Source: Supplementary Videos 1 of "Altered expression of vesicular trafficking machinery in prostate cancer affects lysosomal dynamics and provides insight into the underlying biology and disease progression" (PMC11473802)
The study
The authors film lysosomes in cultured human prostate cells, measure trafficking genes and proteins in cell lines and patient tissue, and test what over-expression, siRNA knockdown and the synthetic androgen R1881 do to lysosomes and cells.

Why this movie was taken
It gives representative examples of the live imaging used for lysosome tracking, with no drug or knockdown. Cells were transfected with LAMP1-GFP, which marks lysosomes; signal appears dark on a pale background. There are seven labelled panels, one cell line each. Top row, non-malignant lines: PNT1a, PNT2, PWR1E. Bottom row, cancer lines: LNCaP, 22Rv1, DU-145, PC-3. Confocal stacks had 18 z-steps of 0.4 µm; whether a projection or a single plane is shown is not stated. 100 frames, 1.46 s apart; the printed clock (min:s) runs from 00:00 to 02:24 (02:22 for 22Rv1). Scale bars 10 µm.

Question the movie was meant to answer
How do LAMP1-labelled lysosomes move, and where do they lie in the cell, in non-malignant and cancer prostate lines?

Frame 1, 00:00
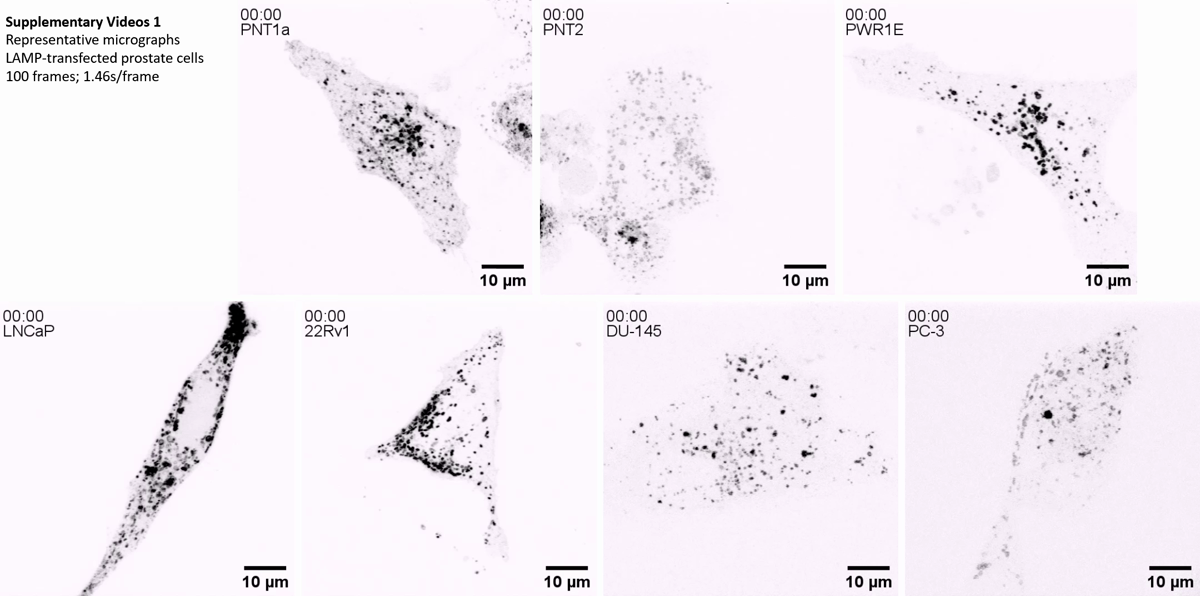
Each cell distributes its lysosomes through a tug-of-war between motors on microtubules. In other cell types, dynein, recruited through adaptors such as Rab7-RILP, pulls them toward the perinuclear microtubule-organising centre, while kinesins, recruited through BORC-Arl8, carry them outward. Position matters: central lysosomes tend to fuse with autophagosomes and degrade cargo, while peripheral ones are better placed for nutrient signalling and exocytosis. LAMP1-GFP labels the limiting membrane of lysosomes and late endosomes, so it reports location and movement, not acidity or enzyme activity. The movie will test how the two pulls balance in unperturbed non-malignant and cancer lines.

At the start, PNT1a and PWR1E hold a dense central cluster with scattered outliers, consistent with strong inward transport. The main PNT2 cell is more dispersed, though its neighbour is clustered, so cells within a line differ. LNCaP packs lysosomes into one tip and along both sides of a clear area, probably the nucleus; 22Rv1 crowds them along two margins meeting at a corner. DU-145 spreads them out to its edges, and PC-3 carries small ones into a long tail. The faint haze outlining PNT1a is probably LAMP1-GFP at the plasma membrane, perhaps from over-expression. Motion cannot be judged yet, and one or two cells cannot represent a line.

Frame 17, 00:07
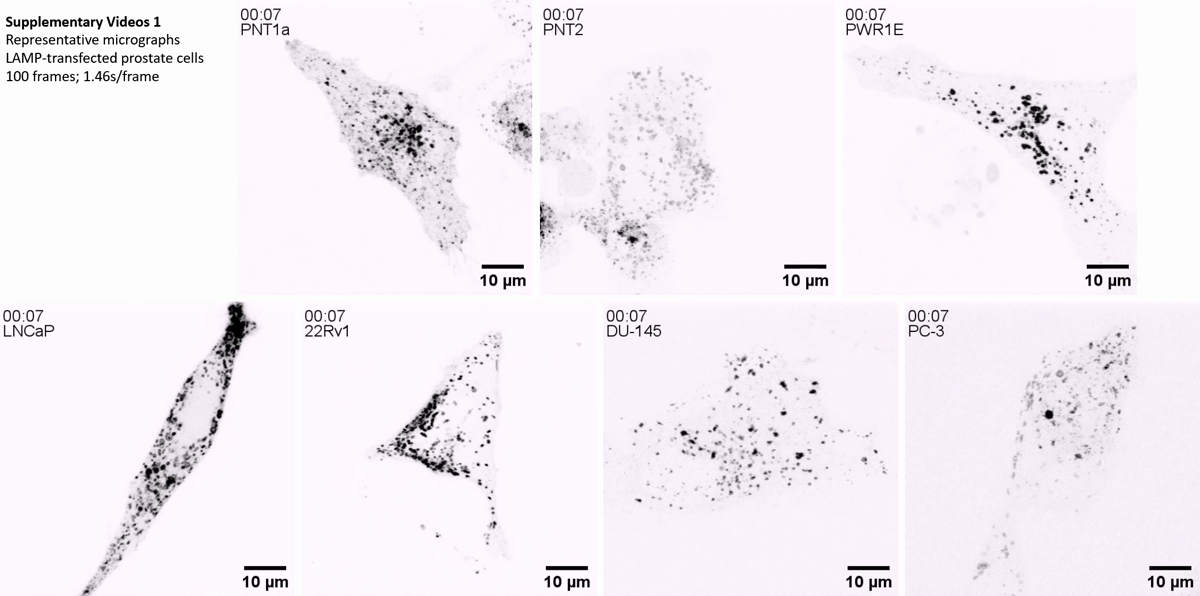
The cells keep their lysosome layout while individual lysosomes shuffle within it, which suggests a near-balance of inward and outward transport rather than a fixed arrangement. Over these seven seconds the central clusters of PNT1a and PWR1E, the packed LNCaP tip and the crowded 22Rv1 margins all persist, and the largest PC-3 body hardly moves. DU-145 shows the clear exception: a rod-shaped lysosome in its tapering arm runs almost 10 µm toward the cell body between 00:00 and 00:04, about 2 µm/s, then halts. So fast and straight a run needs a motor, most simply dynein if microtubule minus ends lie centrally. In monkey kidney cells, actively moving lysosomes had median speeds near 0.6 µm/s (PMC3908945), so this is a quick run. Most others jiggle or pause; crowding, tethering to ER or actin, or opposing motors could each hold them.

In the LNCaP body, the largest clumps break into smaller, paler spots within a few seconds. Neighbouring lysosomes may be separating, but a slight focus shift would look similar, so this does not establish fission or dispersal.

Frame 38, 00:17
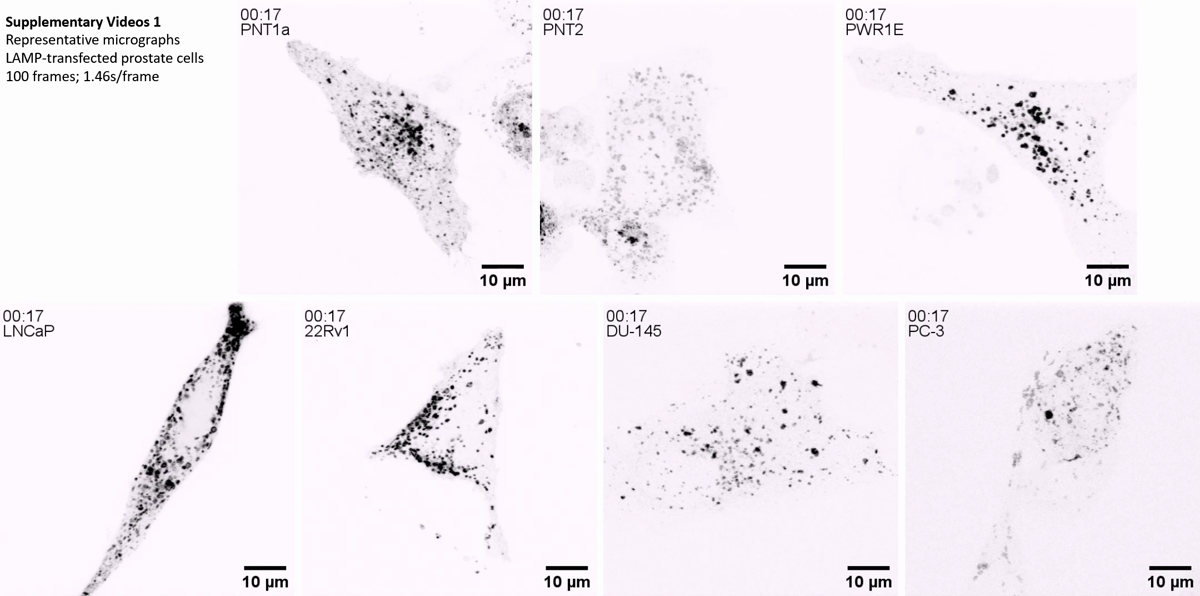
Lysosomes keep trading places locally without redrawing any cell's overall map, so short, reversible transport probably still outweighs sustained net flow inward or outward. In 22Rv1, a tight row along the inner edge of one crowded margin loosens over several seconds into separate lysosomes, yet the margin stays populated. Motors pulling individual lysosomes along nearby microtubules could do this, as could crowded neighbours shifting apart or moving in depth. In DU-145, neighbours in the lobe that projects from the cell body close up into one larger body by 00:13, which may be docking or fusion, and the largest body, at the base of the tapering arm, creeps almost 4 µm outward. The PNT1a and PWR1E clusters, the LNCaP tip and the large PC-3 body hold their places.

Some LNCaP lysosomes beside the probable nucleus show pale centres, as expected for LAMP1 on a limiting membrane around an unlabelled lumen. In PC-3, a compact lysosome several micrometres from the large body draws out a thin curved process, lengthening from about 2 µm at 00:12 to nearly 4 µm by 00:17. One end stays thick, so a lysosomal tubule fits better than lysosomes in a row.

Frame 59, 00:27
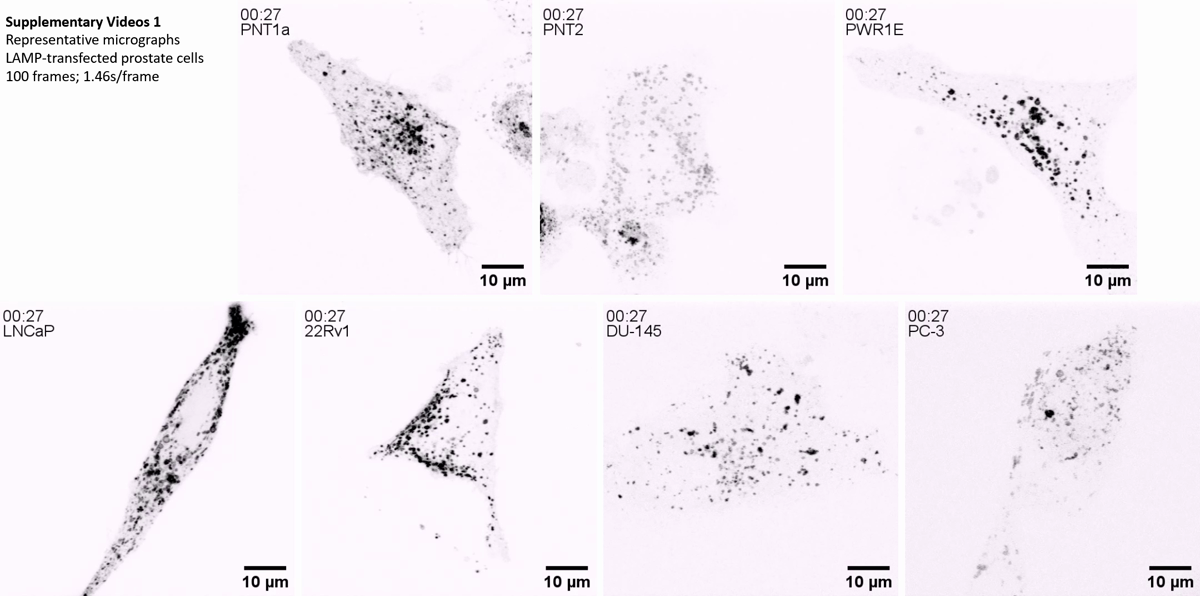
Directed transport shows again through the local shuffling, most clearly in DU-145. One large lysosome near the cell edge stretches along its path at about 00:21 and covers roughly 4 µm toward the cell interior by 00:26, then slows as it nears a neighbour. Its fastest step, about 1.5 µm/s, is well above the surrounding jiggle and fits dynein pulling along a microtubule, although kinesin could drive it if the track points inward. It stays tapered through three successive scans, even while slowing, so membrane drawn out between motors and drag is likelier than scan blur.

Most lysosomes stay near where they were: the PNT1a and PWR1E clusters, the LNCaP tip and the large PC-3 body persist. Rare runs among many restrained lysosomes can therefore move cargo without changing the cell's map. In the DU-145 lobe, the enlarged body joins a trail of smaller ones, so contact there builds a lasting group.

The PC-3 lysosome keeps its curved process, 3–4 µm long, throughout. A faint curved thread near one 22Rv1 margin at about 00:25 may be another tubule, but it is brief.

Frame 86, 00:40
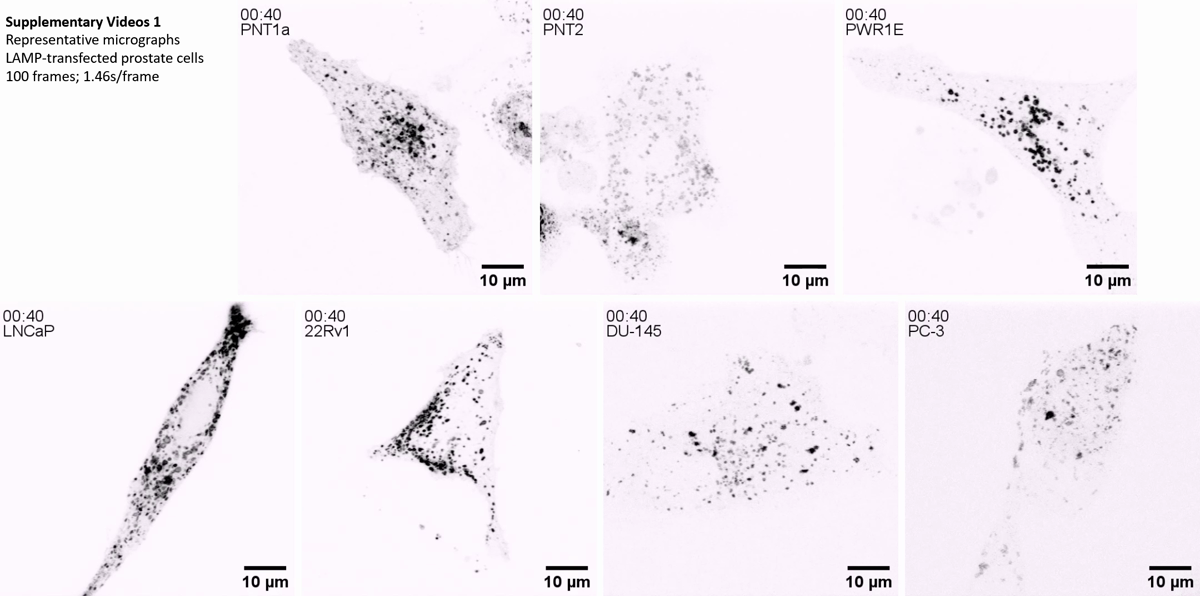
PWR1E now carries one lysosome on a long run outside its cluster: from 00:33 it moves about 7 µm by 00:41, up to 1.6 µm/s, around a lysosome-poor area that is probably the nucleus. The path neither approaches nor leaves the cluster by much, so it cannot be assigned to dynein or kinesin. The cluster itself stays put while its members change spacing. In DU-145, the lysosome that ran inward touches its neighbour by about 00:29 and the pair stays together. The 22Rv1 margins remain crowded, and the faint thread there is gone by 00:29. No cell gains a net inward or outward flow.

The large PC-3 body stays almost still. Doubling lysosome diameter did not slow motor-driven runs in monkey kidney cells (PMC3908945), so a tether explains it better than bulk alone. The other PC-3 lysosome pulls in its process, shortening from about 3 µm at 00:29 to under 2 µm by 00:35, as a retracting tubule would.

LNCaP again shows large dark clumps, so the earlier paling was not lasting dispersal. A fine labelled thread begins to project from its packed tip. Fine threads also fringe one end of PNT1a, probably filopodia or retraction fibres, which strengthens the case for some LAMP1-GFP at the plasma membrane.

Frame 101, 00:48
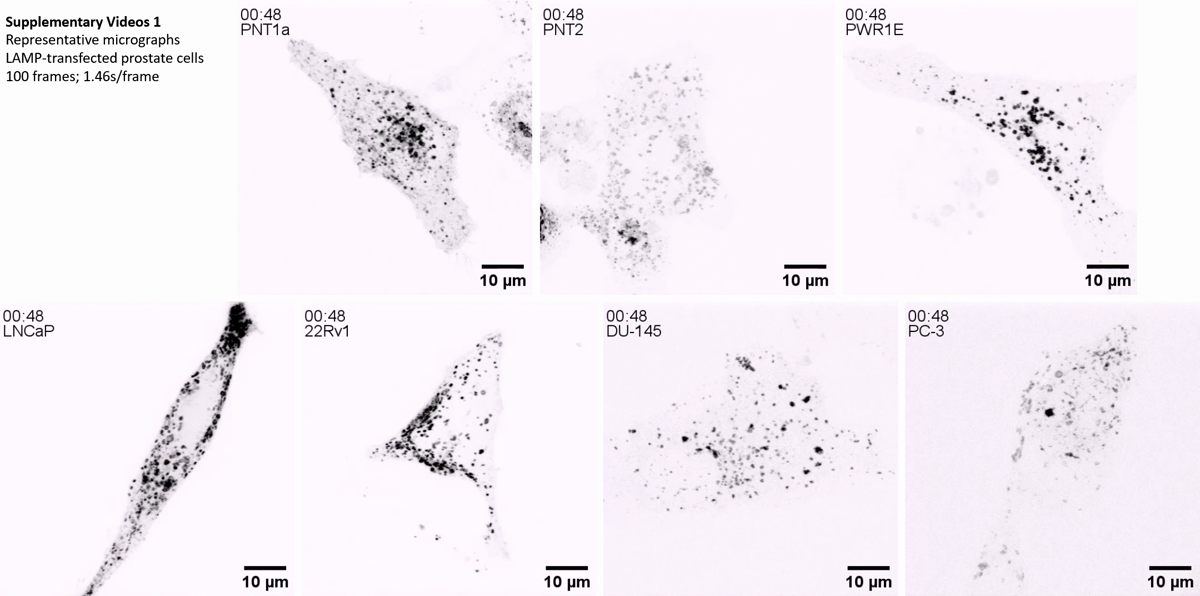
DU-145 lysosomes meet and part within the same few seconds, so contact here need not end in fusion. In the tapering arm a rod-shaped lysosome runs roughly 9 µm toward the cell body between about 00:42 and 00:48, most of it after 00:45, and closes on two large bodies that were already at the arm's base. In the opposite sense, the touching pair begins to separate at 00:45, one partner heading back toward the edge from which a lysosome of the pair had come. Inward and outward motors are thus probably both active in neighbouring cytoplasm, although the rod's largest single step, about 5 µm, makes its identity less certain there. The group in the projecting lobe stays together and becomes slightly more elongated.

Elsewhere the balance holds. PNT1a and PWR1E keep their clusters, 22Rv1 its crowded margins, and LNCaP its packed tip and clear probable nucleus. The LNCaP thread lengthens as a straight projection while the lysosomes behind it stay put.

The large PC-3 body stays put and looks rounder. The smaller PC-3 lysosome draws out again to about 3 µm by 00:47; repeated rounding and stretching of one organelle supports tubule extension and retraction.

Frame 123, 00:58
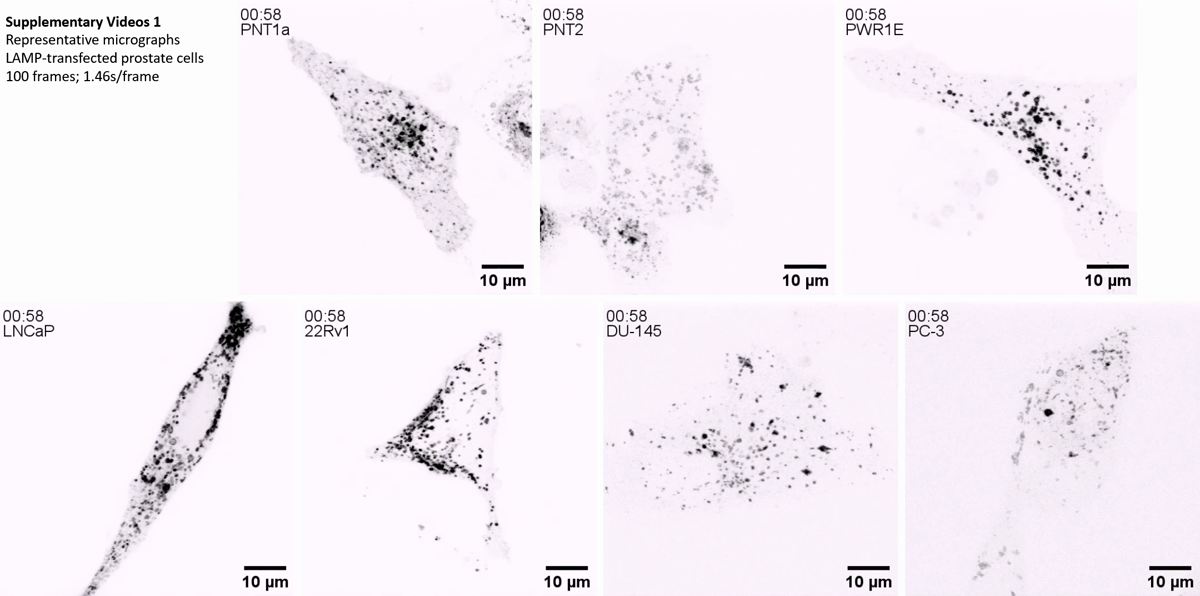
DU-145 lysosomes part in opposite directions, so at least some of the close contacts noted earlier are temporary. Of the former pair, one moves outward until about 00:53, close to where the earlier inward run began, while the other leaves toward the interior from about 00:51. Opposing motors acting on partners that never stably fused would explain this well. Elsewhere in the cell, the largest body of a group on the side of the cell centre away from the arm jumps almost 4 µm inward by 00:51, roughly 1.3 µm/s, and lies against its neighbours by 00:57, so this group tightens. In the arm, the incoming rod joins the smaller of the two large bodies at its base; docking or fusion cannot be told apart. The lobe group stays together.

LNCaP's packed tip extends its fine labelled thread to about 3 µm by 00:54, and the thread bends into a hook by 00:58, while the lysosomes behind it stay put. It is probably a filopodium or retraction fibre carrying LAMP1-GFP in its plasma membrane rather than a lysosomal tubule. Lysosomes still line both sides of the probable nucleus, which excludes them.

PNT1a and PWR1E keep their clusters, 22Rv1 its crowded margins, and the large PC-3 body its place, so local exchange still causes no net redistribution.

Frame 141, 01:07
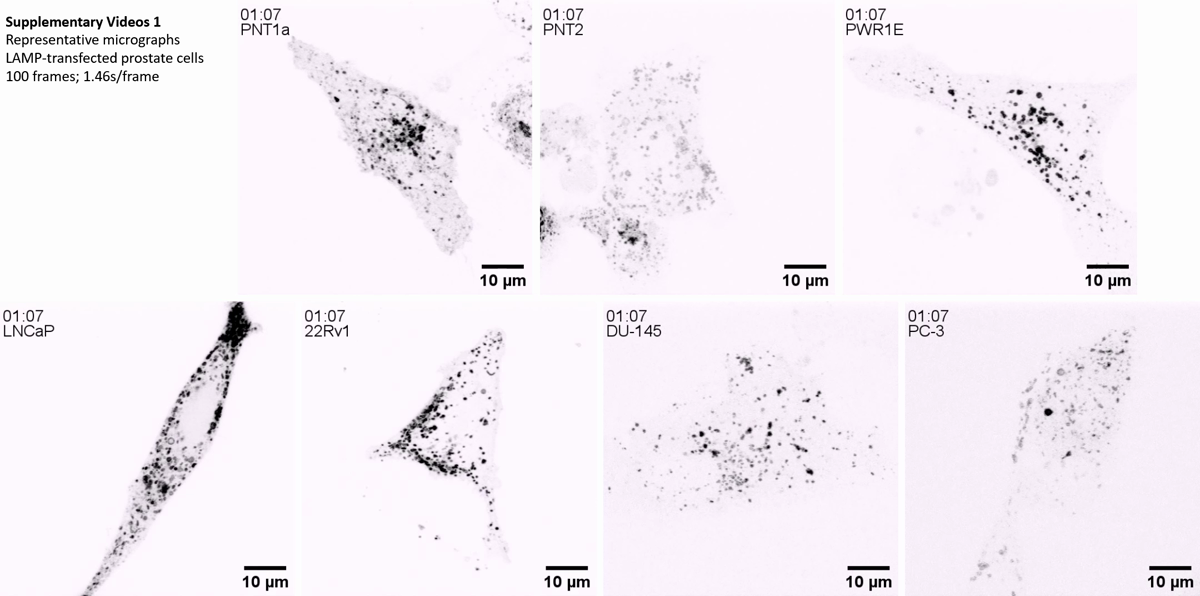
DU-145 hauls its largest body inward: the body at the base of the tapering arm starts moving at about 01:00 and covers some 5–6 µm toward the cell centre by 01:04, at up to 1.5 µm/s. It then stretches into a string 3–4 µm long instead of staying compact, so it was probably a cluster of lysosomes whose members follow one another along a track, with dynein the likely motor. A large body that had held its place for most of a minute can thus be mobilised abruptly, which argues that a releasable tether or a motor balance, not bulk, had held it. The smaller body beside the old site stays behind, and the lobe group remains together.

LNCaP curls its surface thread back into a shrinking loop between 01:01 and 01:07. Actin disassembly and rearward flow could draw in a filopodium this way, although a fibre folding against the cell is also possible. As the loop shrinks, a strongly labelled body, probably a lysosome, moves into the base of the projection, so membrane traffic can enter a site that is pulling back.

The PNT1a and PWR1E clusters, the 22Rv1 margins and the large PC-3 body persist, so there is still no net redistribution.

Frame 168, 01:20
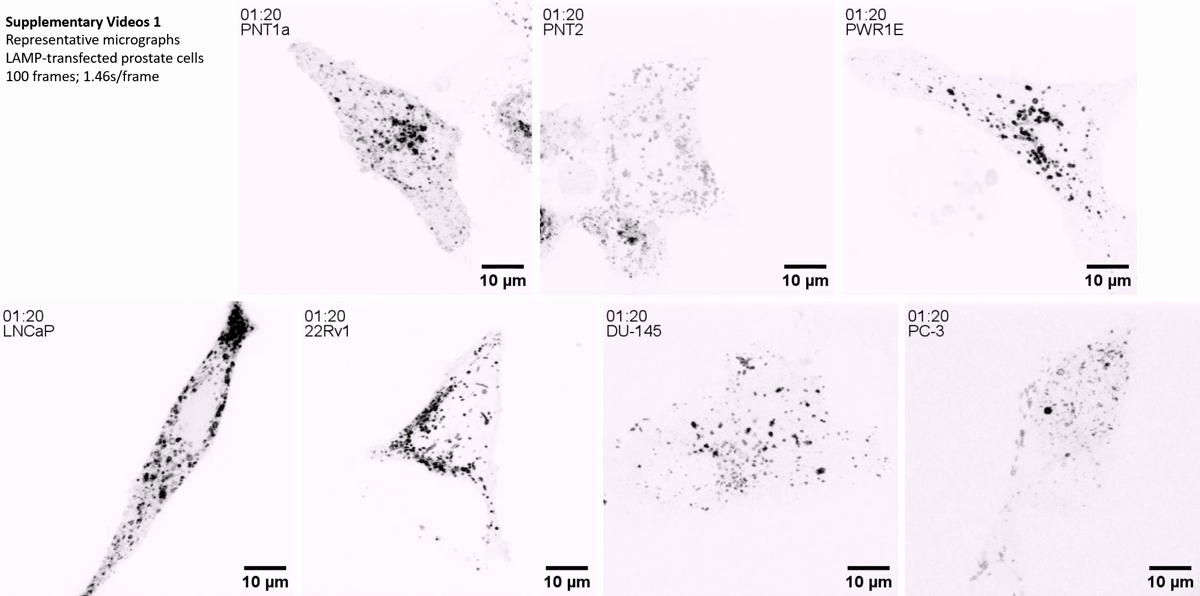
Lysosomes keep separating and regrouping over short distances, again without a net pull inward or outward. In DU-145, the string left by the inward run unravels into several bodies from about 01:14, confirming that the former large body was a cluster. The smaller body left at the arm's base moves the other way, ending two to three micrometres farther out, about half of that in the last step before 01:20. The largest body of the group across the cell centre also pulls about 2 µm away from its neighbours, toward the cell edge, at 01:08–01:12. Outward moves now follow the inward ones made by these same bodies or their neighbours, as expected if each lysosome carries both kinds of motor.

Along one side of LNCaP's probable nucleus, a dense lysosome clump persists to about 01:17, then looks thinner and broken into spots at 01:20. Neighbours may be parting, although a focus change remains possible. The packed tip and its short spur persist.

22Rv1 shows rods 3–4 µm long between its margins, possibly tubular lysosomes. The smaller PC-3 lysosome stays compact, under 2 µm, and pales without leaving; the large body holds. PNT1a and PWR1E retain their layouts.

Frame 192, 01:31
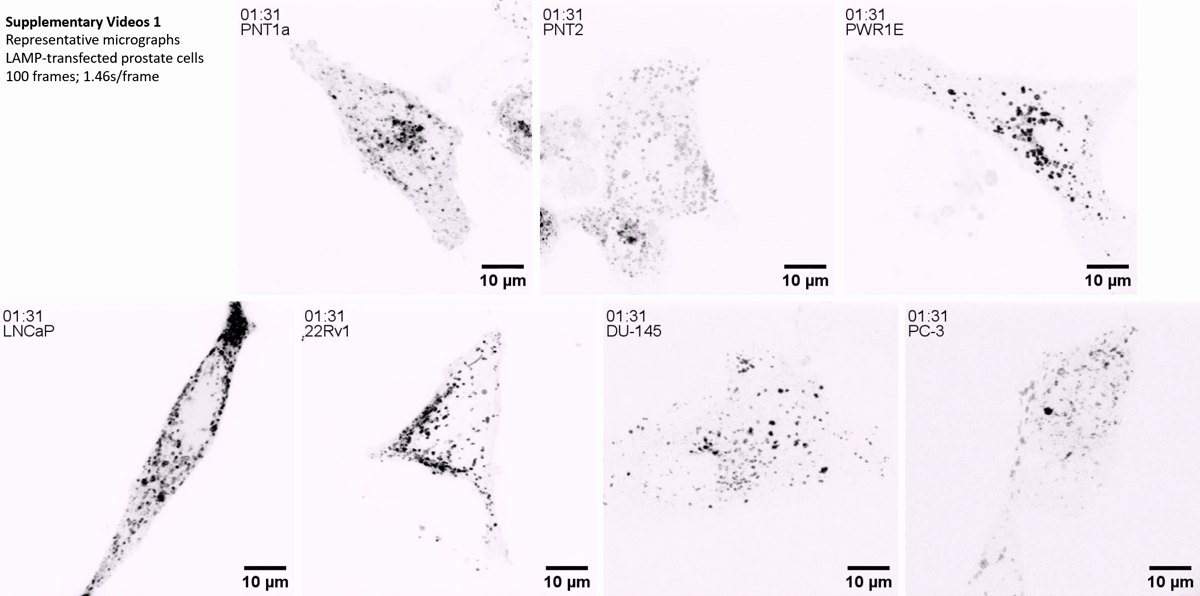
A 22Rv1 lysosome has very probably become, or sent out, a tubule. A thin labelled thread about 5 µm long lies beside the far end of one crowded margin by 01:28, with dark lysosomes near its inner end, and by 01:31 it lies almost 5 µm farther toward the narrow end of the cell, curved along the margin. Seeing it in consecutive scans excludes a fast lysosome blurred during one scan, and its movement makes a fixed surface fold unlikely. In damaged lysosomes of other cells, such tubules extend with kinesin, retract with dynein and can travel along microtubules (PMC11188082). A rod between the margins, present to about 01:25, is gone by 01:28. The crowded margins stay put.

In DU-145, the body that had left its group for the cell edge returns: from 01:20 it moves back some 4 µm and rejoins its neighbours by about 01:30. One organelle has now gone out and come back along a similar path, so its motors switch direction instead of one kind simply winning.

The PNT1a and PWR1E clusters, LNCaP's packed tip and spur, and PC-3's large body persist, so the exchange remains local.

